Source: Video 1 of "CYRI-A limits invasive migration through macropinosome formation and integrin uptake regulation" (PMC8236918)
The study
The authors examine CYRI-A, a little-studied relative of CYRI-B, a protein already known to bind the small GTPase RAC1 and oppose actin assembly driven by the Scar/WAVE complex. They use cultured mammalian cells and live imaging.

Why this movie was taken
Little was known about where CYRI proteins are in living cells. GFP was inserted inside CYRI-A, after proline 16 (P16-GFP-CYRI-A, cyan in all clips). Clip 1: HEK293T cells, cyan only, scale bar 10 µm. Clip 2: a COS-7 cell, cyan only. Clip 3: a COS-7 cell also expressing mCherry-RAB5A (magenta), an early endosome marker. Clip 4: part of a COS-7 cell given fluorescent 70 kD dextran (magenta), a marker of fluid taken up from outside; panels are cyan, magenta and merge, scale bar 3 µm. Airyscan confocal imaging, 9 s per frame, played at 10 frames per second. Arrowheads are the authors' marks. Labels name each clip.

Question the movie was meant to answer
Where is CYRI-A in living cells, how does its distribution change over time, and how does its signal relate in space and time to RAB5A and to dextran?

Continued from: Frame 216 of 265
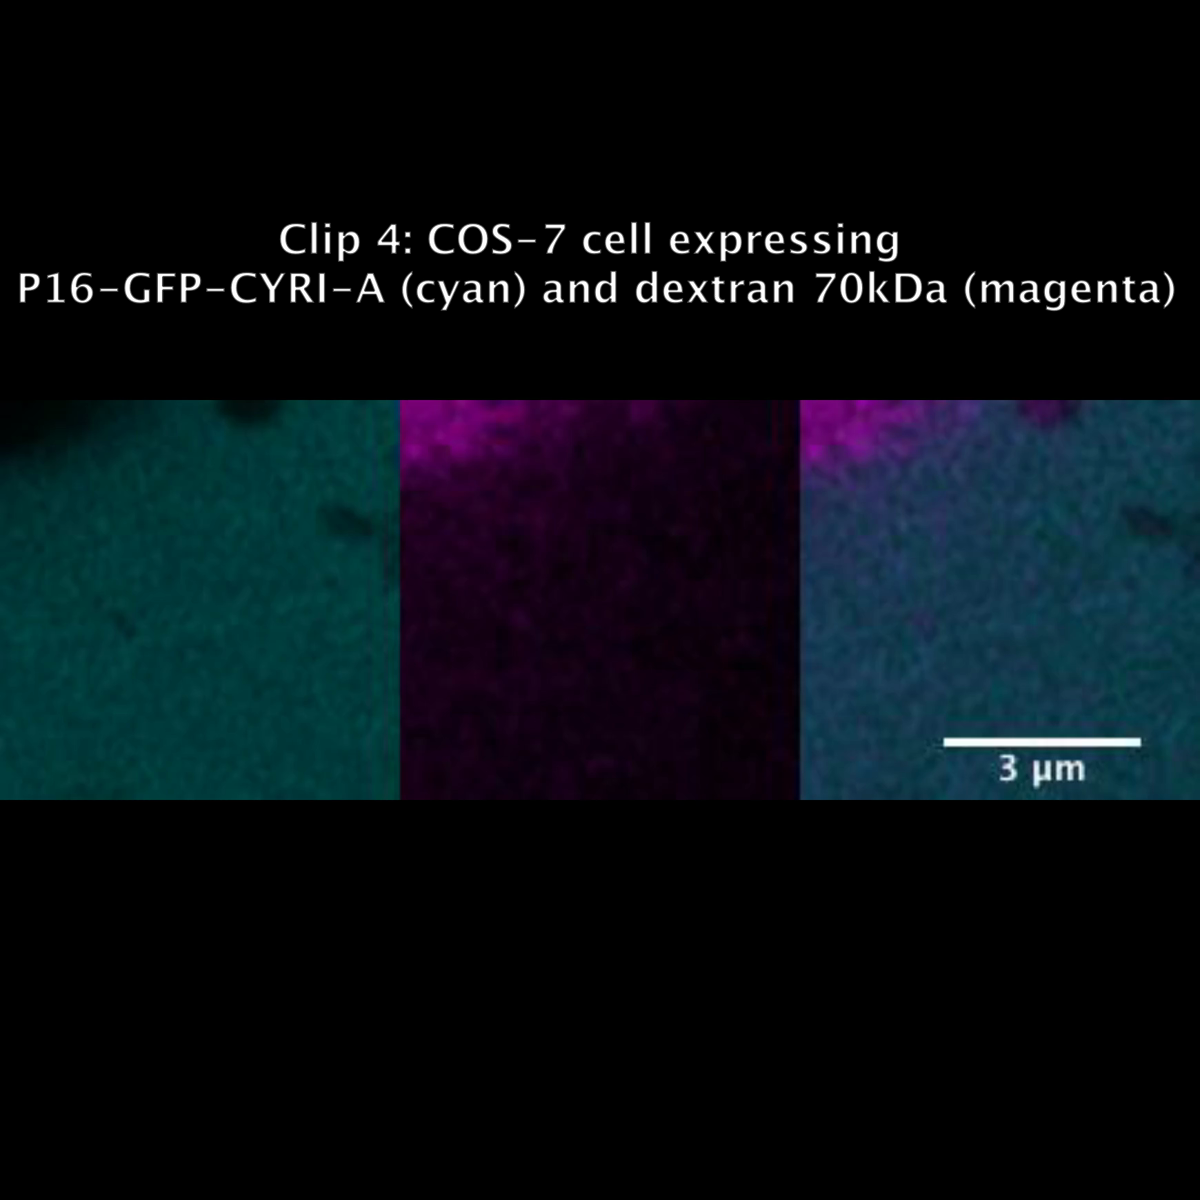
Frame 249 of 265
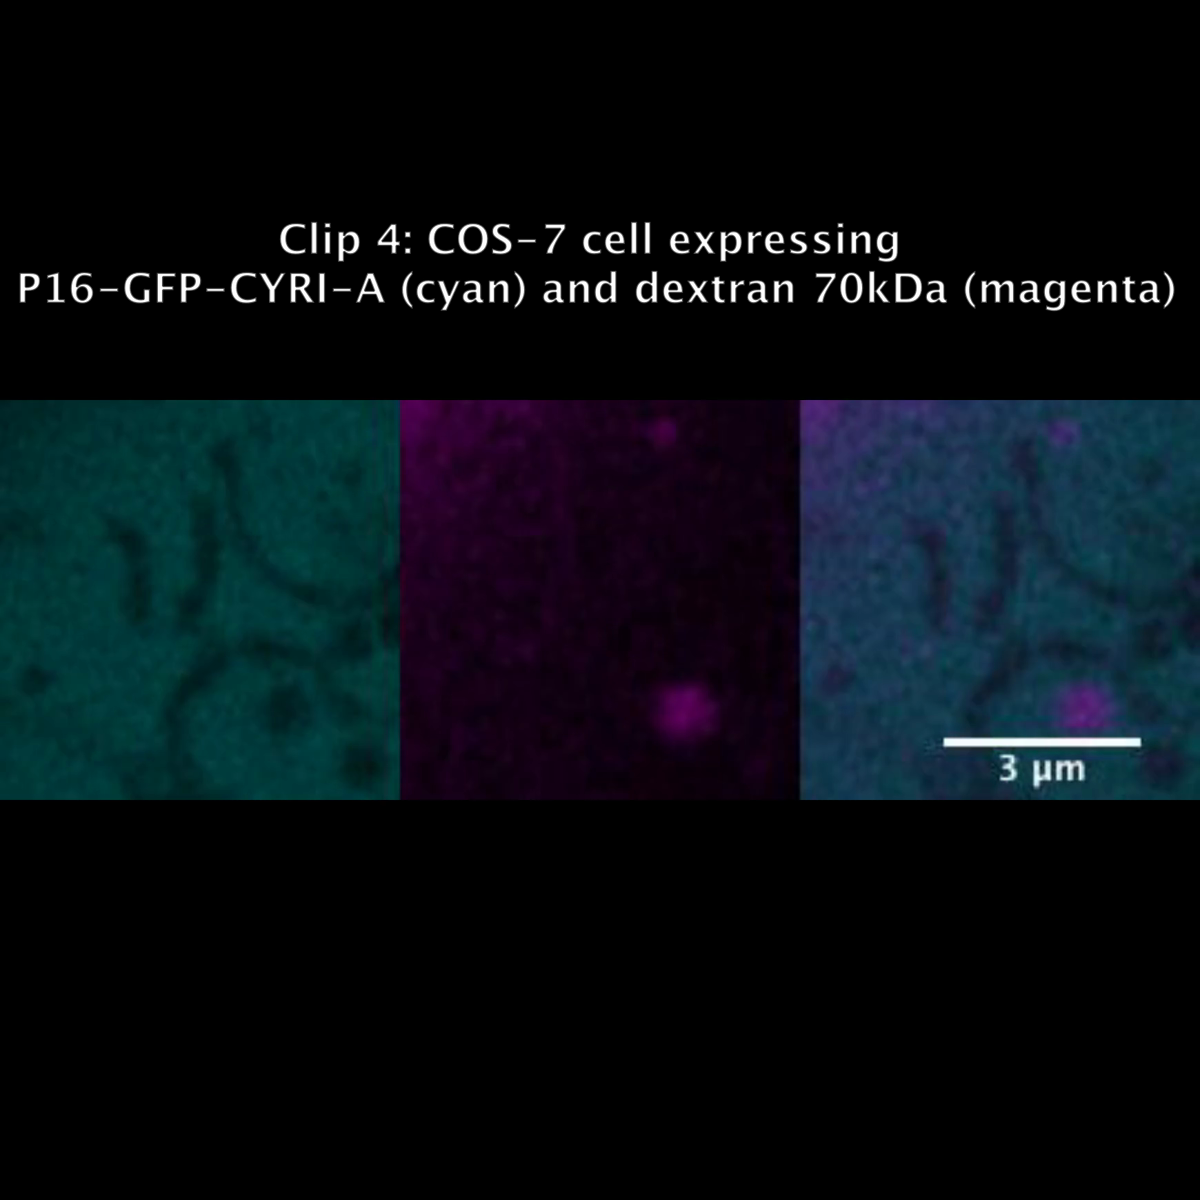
CYRI-A coats a macropinosome for under a minute as it forms and then leaves while the fluid cargo stays, the direct evidence that the earlier clips lacked. Two small dextran spots appeared inside the margin at frame 226. At 228 a hazy CYRI-A patch spread over an irregular streak of dextran, probably a cup on the cell's upper or lower surface seen face-on. One frame later a complete CYRI-A ring about 1.6 µm wide enclosed dextran. The rim stood at about 1.6 to 1.7 times the cytosolic level at frames 229 to 231, fell to about 1.1 at 233 and was absent at 234. The hollow stayed sharply dark and dextran-filled, so a focus shift does not explain the loss. A small dextran spot touched the compartment at 233 and was gone at 234; it may have fused with it.

The bare compartment can be followed to frame 238 and probably to 248, with jumps of a few micrometres that suit motor-driven transport, and CYRI-A never returned. Its dextran brightened while its width fell from about 1.4 to 1.0 µm, as expected if it was losing water; in macrophages, ion efflux drives such shrinkage (PMC9203271). Now a dextran compartment is dim and blurred, probably lying out of focus, or is a different one. A second CYRI-A haze at frame 236 gave no ring in this plane.

The elongated, dextran-free hollows gathering nearby are probably mitochondria, the likely identity of the one I left open earlier.

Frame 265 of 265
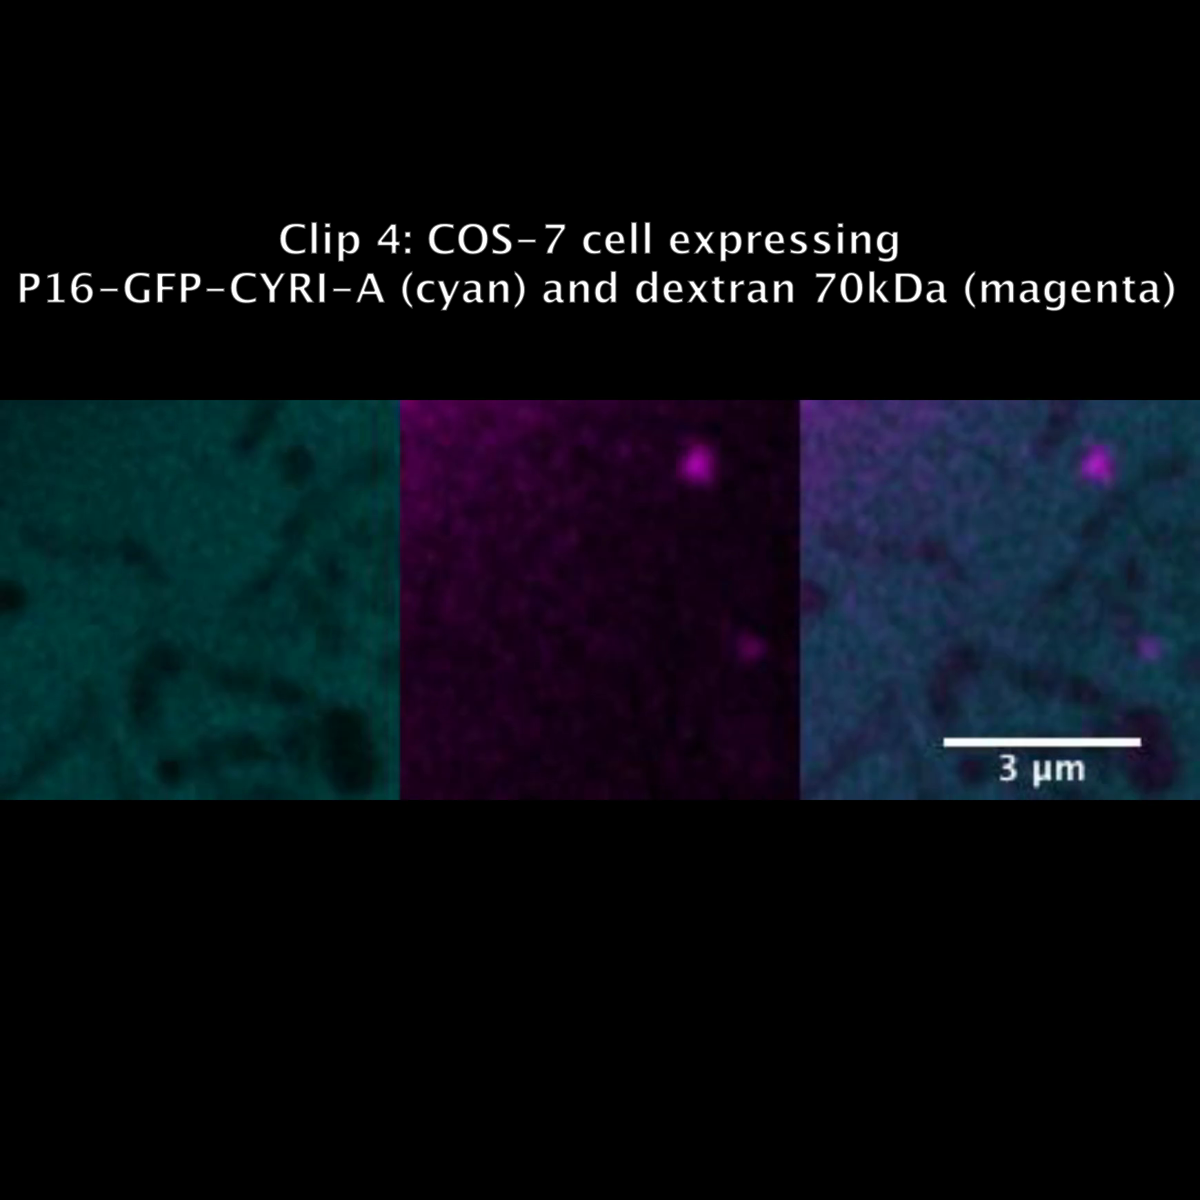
Macropinosomes in this region are now past their CYRI-A stage: they keep their fluid cargo and move through the cytoplasm without recruiting the protein again. A dextran-filled compartment about 1 µm wide lay near the upper edge of the field at frame 250, slipped partly out of view at 252 to 253 and was back from 254 to 258. It excluded CYRI-A from its lumen and never had a bright rim. Its dextran was brighter than in the bare compartment of the preceding minutes and its width slightly smaller, which continues the earlier trend. It may therefore be the same macropinosome still concentrating its contents by losing water, but the gaps in view leave identity open.

A smaller dextran spot, about 0.6 to 0.8 µm wide, appeared beside it at frame 258 and was still present with it at 261. The spot is therefore not the shrunken form of the larger compartment; it may be a fragment of it or a separate endosome. Similar small spots remain now, also without a CYRI-A rim.

The long hairpin-shaped hollow that bends and shifts between frames lacks dextran, fitting a mitochondrion. A large vacuole lower down also lacks dextran.

Across the clips, CYRI-A marks a brief early stage that overlaps with the arrival of RAB5A. Whether it drives closure or maturation would need a loss-of-function test.

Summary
Cells keep most CYRI-A in the cytosol and concentrate it for about a minute on membranes that are becoming macropinosomes. In HEK293T cells (frames 1 to 50, about 7 minutes), an almost bare vacuole gained a CYRI-A rim and lost it again within about 54 s. Two folding ruffles carried little CYRI-A until rings lit up within a frame or two (frames 25 to 28 and 43 to 45), then dimmed. In COS-7 cells (frames 56 to 105), CYRI-A lined the inner walls of marginal cups and marked rings that sprouted tubules up to about 10 µm long as they disappeared. Alongside RAB5A (frames 111 to 210, about 15 minutes), two compartments passed from CYRI-A alone, through both proteins, to RAB5A alone, in the first case over about 75 s with about 50 s of overlap. The second kept RAB5A for more than four minutes without regaining CYRI-A. With dextran (frames 216 to 265), a CYRI-A ring formed around internalised fluid at frame 229 and was gone by 234 while the fluid stayed. Because CYRI-A opposes RAC1 signalling to Scar/WAVE, its timing suits ending actin assembly around cup closure, but neither RAC1 activity nor actin is imaged in this movie.

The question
The movie answers the question well for location and timing. CYRI-A is cytosolic, with transient enrichment on peripheral cups, rings and tubules; the loss is real where the bare vacuole stays in focus (frames 4 to 10, 26 to 32 and 229 to 238). CYRI-A arrives before RAB5A and peaks as RAB5A begins to bind (frames 148 to 157), and a second round repeats this (frames 170 to 177). Most RAB5A structures carried no visible CYRI-A at the time they were seen. The dextran clip shows CYRI-A around fluid taken up from outside at frames 229 to 233 and none on that compartment afterwards. What remains open is the exact moment of closure, the origin of rings that appear away from any visible cup, and the identity of the dextran compartment after about frame 238. Only two RAB5A handovers and one dextran ring were seen from start to finish.

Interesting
CYRI-A-bearing tubules left compartments that were disappearing (frames 79 to 88 and 99 to 105), whereas the rings followed with RAB5A or dextran became bare vacuoles. These may be two fates. In other cells, macropinosome tubules recycle membrane (PMC8325962), and in macrophages, some cups collapse into long RAB10-positive tubules without becoming macropinosomes (PMC8203412). I am confident of the tubules, but not of their role. Imaging CYRI-A with dextran, RAB10 and recycling cargo, then depolymerising microtubules, would separate these.

CYRI-A lined cups unevenly, most strongly on the wall facing the cell body (frames 56, 72 to 77 and 94 to 97). Actin assembly may be suppressed there while the outer lip still extends. I am moderately sure of the asymmetry, which membrane folds could mimic. Volumetric imaging with a membrane dye, a RAC1 activity sensor and an actin probe would test it.

Rings arose repeatedly at the same HEK293T sites, notably the left cell's lower corner (from frame 3) and its lower protrusion (through frame 50). Those sites may retain local signalling or membrane supply. I am only moderately sure, given few cells. Longer mapping against random placement, with a PIP3 sensor, would test it.

